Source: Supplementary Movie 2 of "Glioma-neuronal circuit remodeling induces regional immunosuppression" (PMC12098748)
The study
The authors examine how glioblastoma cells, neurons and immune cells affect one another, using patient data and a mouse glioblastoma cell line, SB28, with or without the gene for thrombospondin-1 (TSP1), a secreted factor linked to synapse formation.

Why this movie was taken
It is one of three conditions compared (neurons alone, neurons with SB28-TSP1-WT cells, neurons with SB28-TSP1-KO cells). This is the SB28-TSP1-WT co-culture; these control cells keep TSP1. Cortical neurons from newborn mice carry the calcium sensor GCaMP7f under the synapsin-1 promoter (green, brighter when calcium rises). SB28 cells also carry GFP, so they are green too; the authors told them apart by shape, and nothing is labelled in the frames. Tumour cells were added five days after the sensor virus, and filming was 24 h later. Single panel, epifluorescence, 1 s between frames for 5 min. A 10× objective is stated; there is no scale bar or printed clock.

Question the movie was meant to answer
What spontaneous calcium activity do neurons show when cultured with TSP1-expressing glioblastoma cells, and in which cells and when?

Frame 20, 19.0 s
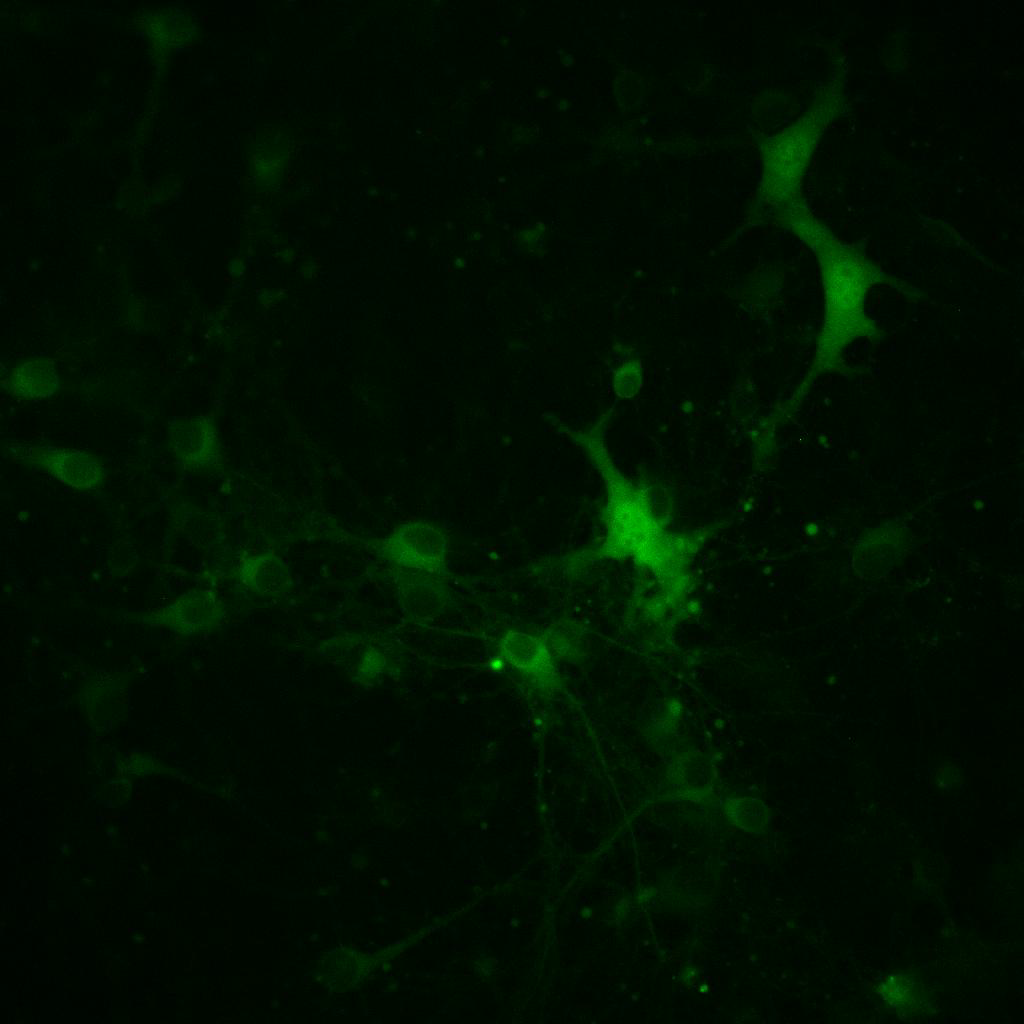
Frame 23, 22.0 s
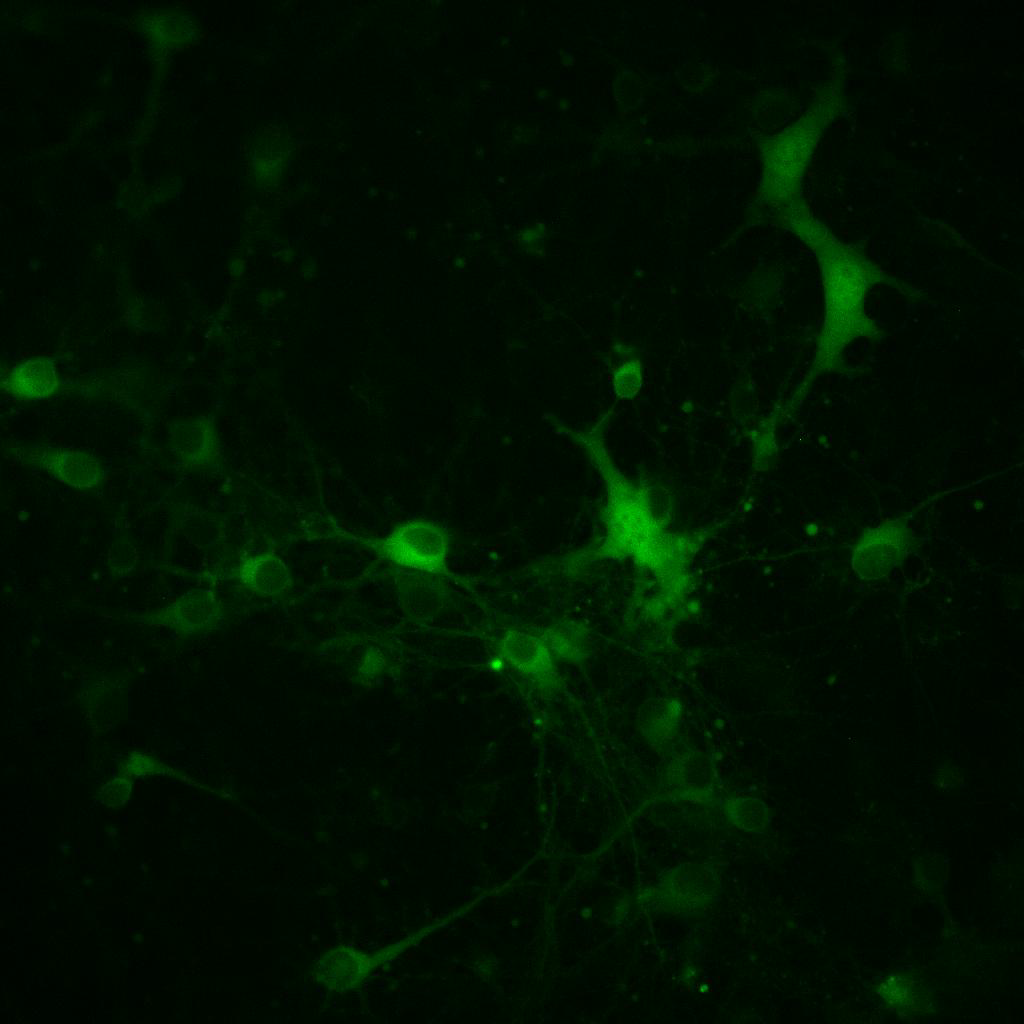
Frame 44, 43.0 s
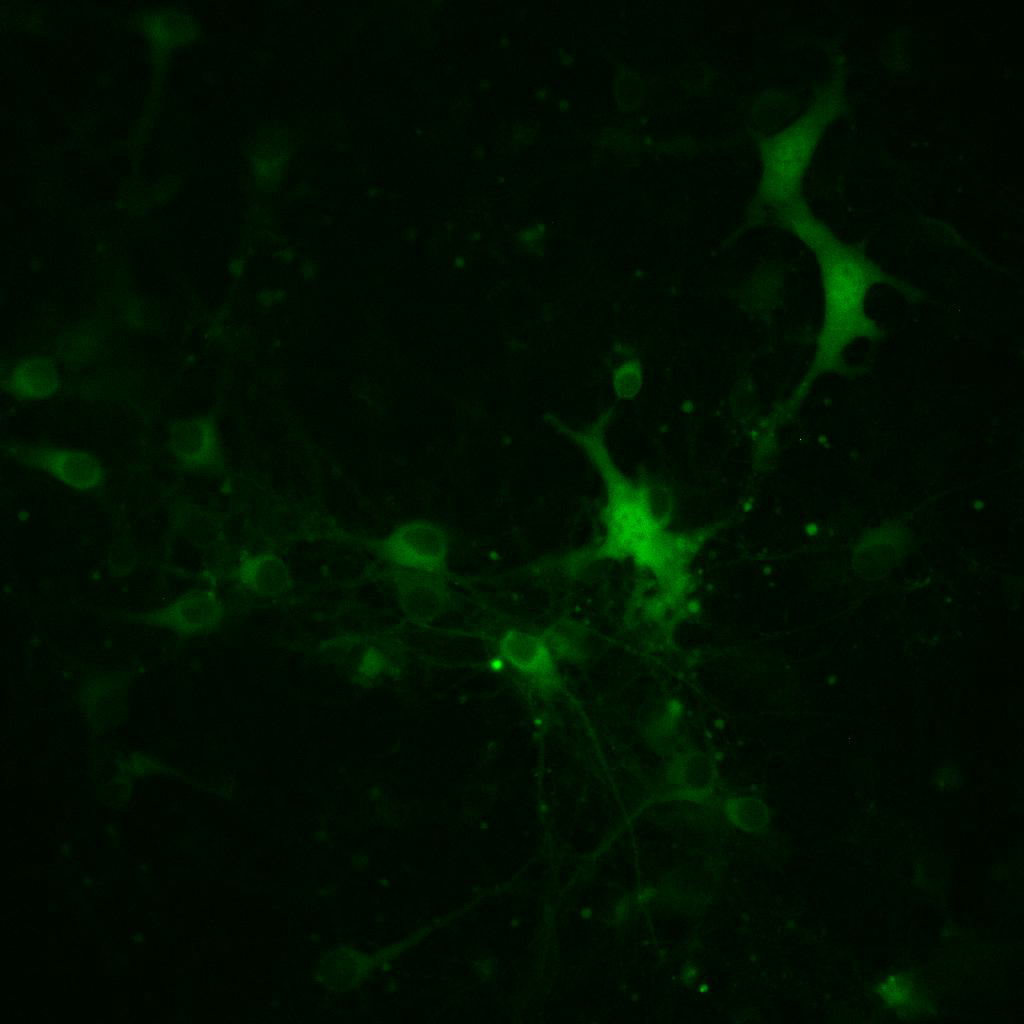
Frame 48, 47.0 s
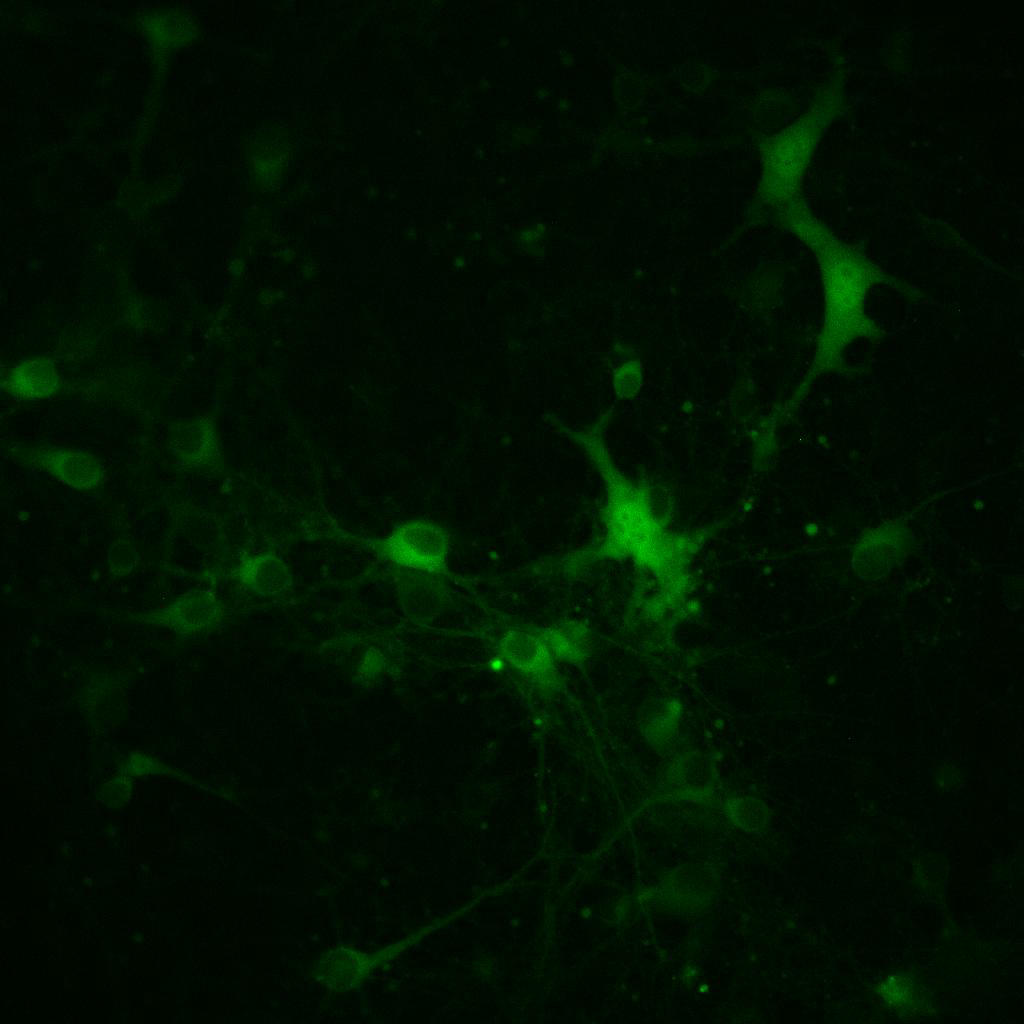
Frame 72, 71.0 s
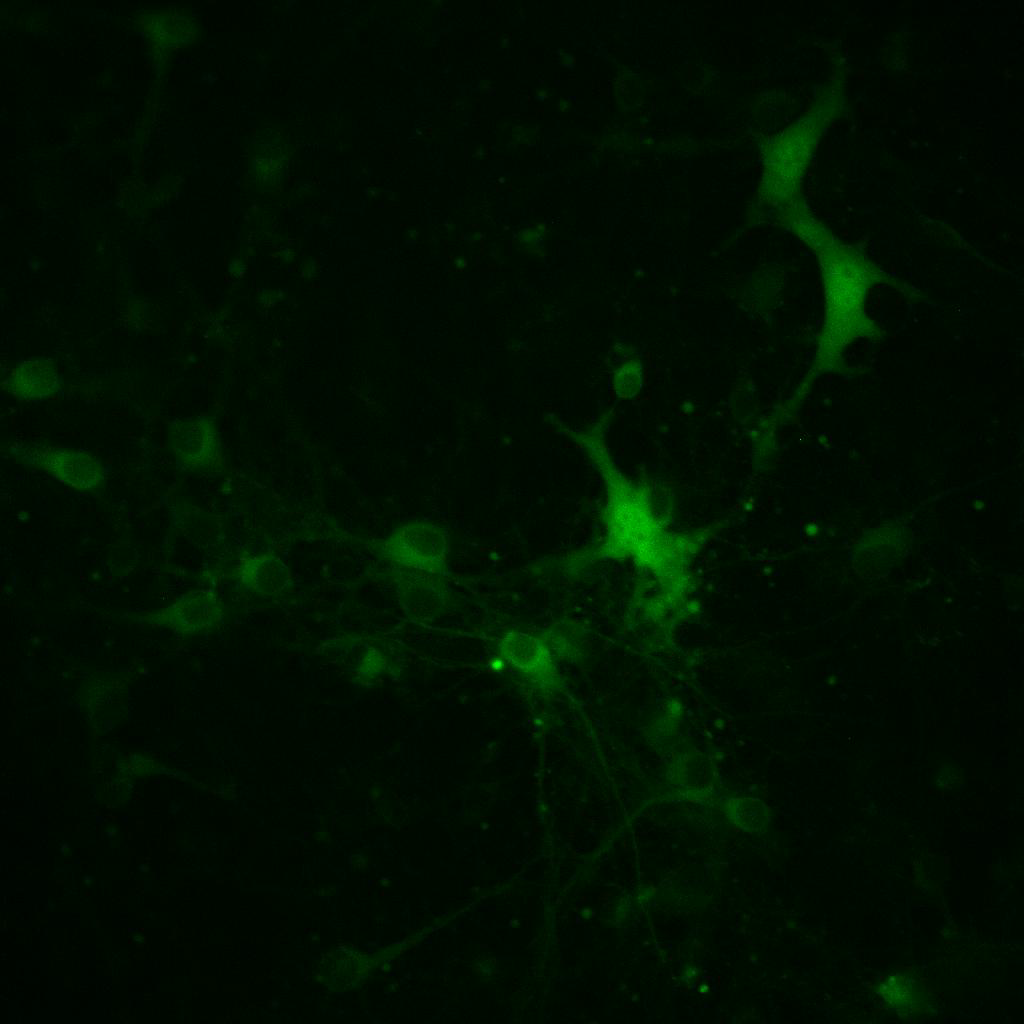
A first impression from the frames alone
A slow-plateau cell appears to lock one-to-one to network bursts, slip, then re-lock. Seen: plateaus start near 6, 29, 53, 82, 120, 149, 181, 209, 234 and 273 s. Bursts start near 20, 44, 72, 113, 152, 194, 221 and 263 s. Through the first four bursts the plateau intervals follow the burst intervals closely (24, 29, 38 s against 24, 28, 41 s), with a lag of about 7-10 s. At the fifth burst the cell is already active, then runs at about 28-32 s. After the sixth burst it tracks again (25, 39 s against 27, 42 s). The plateau at 6 s also fits the lag if the opening calcium tail came from a burst just before filming. A free 30 s oscillator would not readily give the 38-39 s gaps when bursts were late. Inference: weak, delayed coupling from the neuronal network to a slow oscillator. Known from other work: astrocytes can answer synaptic activity after seconds. A weakly coupled neuron with prolonged firing is an alternative. It is one cell, and the pattern was noticed after the fact.

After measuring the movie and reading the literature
Slow flashing cells mostly ignore neuronal network bursts
One blurred cell brightens for about ten seconds roughly every half minute and followed the first four neuronal bursts by 7 to 10 seconds, but that lag was chosen after looking, and none of 16 other slow cells in the three movies followed the bursts more often than chance.

In this co-culture the neurons fire together every 20-40 s, while a blurred, flat cell beside the central tumour cell brightens for about 10 s roughly every 30 s. The first reader proposed that the slow cell follows the bursts, slips, then locks again. Whether bursts cause anything in this cell is untested: nobody evoked or blocked them, and the cell carries no identifying marker.

The times are correct. Of ten plateaus and nine bursts, the first four bursts were followed by a plateau after 9.0, 9.2, 10.4 and 7.4 s. The fifth burst came 2.7 s after a plateau had begun. The next three delays were 15.1, 12.9 and 10.1 s, so "re-locking" is generous. The plateaus keep a constant outline and occur while the neurons are silent.

One result favours the reader. With a 6.5-10.5 s window, 5 of 9 bursts are followed by a plateau, against 1.1 expected (p = 0.011), about what a simulated cell reset by 70% of eligible bursts would give. But that window was taken from this cell. If any 4-s window is allowed, p is 0.05-0.20, and phase measures are unremarkable. One such cell among 17 would turn up about one time in six by chance. The free-window test is weak, so it cannot exclude partial coupling.

The comparison weighs more. I traced 16 other slow cells: four in this field, five with neurons alone, seven with knockout tumour cells. None exceeded chance (lowest p 0.19), and together they gave 10 hits in 127 burst-by-cell pairs, with 10.0 expected. Neighbours in the same field run at about 39, 32 and 13 s, one starting only at 189 s. Gaps of 38-39 s need no late burst, because unlocked slow cells vary as widely. Some of these cells have few plateaus and might lock at other delays.

Two loose ends remain. A nearby slow cell starts close to this one for six plateaus, then separates (p = 0.09). And the cell could be a neuron with prolonged firing; glia is inferred from its shape and speed.

Slow cells occur without tumour cells, so they do not require them; nothing here speaks to TSP1. The paper plots fast neuronal transients and labels neurons and tumour cells only. Slow oscillation beside unlocked rhythmic neurons is already reported for brainstem astrocytes (PMC3198395), and slow oscillations persist without spikes in striatum (PMC3893197). What is left is a caution: these synapsin-GCaMP fields contain slow cells that should not be counted as neurons without a marker.

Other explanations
1. Weak delayed coupling of bursts to this one cell (first reader), about 14%. For: 5 of 9 bursts in the window; four consecutive delays within 3.1 s, reached in 1.3-7% of surrogates; long plateau gaps (38, 39 s) around late bursts. Against: burst 5; delays of 13-15 s after bursts 6-7; a gap necessarily exceeds its burst phase, so that match is partly built in; absent in 16 of 16 other slow cells.
2. Slow cells coupled to one another, about 4%. The nearby cell b (x715, y820) starts within 3-7 s of this cell for six plateaus from about 50 to 215 s, then separates; correlation 0.32, p = 0.09; the other two pairs p = 0.28 and 0.62. Suggestive only.
3. Plateaus suppress or trigger bursts, about 3%. Bursts within 12 s of a plateau onset (3 of 10 events incl. the partial one) are no rarer than chance, p = 0.34-0.42.
4. Optical artefact or burst bleed-through, <1%: plateaus occur while neurons are silent.
Identity rival, separate from timing: a neuron with prolonged firing. Against: diffuse flat outline, no visible neurites, no clear burst response of its own. Not excluded. A tumour cell is less likely: nearly dark between events, and similar slow cells occur in the tumour-free movie.

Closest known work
Nearest: PMC3198395 (opened, passages): neonatal brainstem slices where astrocytes oscillate spontaneously without phase-locking to rhythmic neurons; after disinhibition 304 of 307 showed no cycle-locked signal. Same: slow cells beside rhythmic bursts, unlocked. Differs: tissue, respiratory rhythm, identified astrocytes. Left as new: only that the same is seen in these cortical cultures with and without glioma cells, in unidentified cells.
PMC3893197 (opened, passages): spontaneous slow Ca oscillations in striatal astrocytes and putative neurons, not blocked by TTX or CNQX+AP5; putative-neuron events median about 18 s. Differs: slice, striatum, dye, drugs tested.
PMC4471369 (opened, passages): astrocyte-neuron synchrony appears during seizure-like events, not preictally.
PMC5519671 (opened, passages): astrocyte and neuron transients synchronised without lag in vivo; the opposite case.
PMC9208011 (opened, passages): neuron and astrocyte calcium networks in cortical culture; no single-cell lag test seen. PMC6351728 (opened, passages): neuron-astrocyte culture dataset.
PMC11265795 (abstract opening only): aberrant calcium waves after synapsin AAV indicators; a different phenomenon.

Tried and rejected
Lag-6 autocorrelation map to find slow cells: missed the 10 s plateau cell; replaced by ICA and seeded maps. In a check some ROIs were contaminated by neuronal bursts (main a; neuron-only 255,107 and 338,429; KO 448,848), giving 7 vs 10.4 expected and a false 7-of-7 'lock' at 1 s for 255,107; a check redid this with small ROIs and burst removal (338,429 and 448,848 dropped) and the false lock vanished (1 of 7). In a check burst removal over-subtracts some KO and neuron-only traces, so amplitudes there are unreliable though onsets agree with a check to about 3 s.
Power: the free-window test is weak (detects a fully reset simulated cell 35% of the time); the fixed-window test is strong in a cell like this one (98%, 87% and 61% at 100, 70 and 50% reset), but several other cells have only 3-5 plateaus, so per-cell power there is lower, and they could lock at another lag (free-window p 0.30-1.0).
Also tested: slow-slow coupling, burst avoidance.

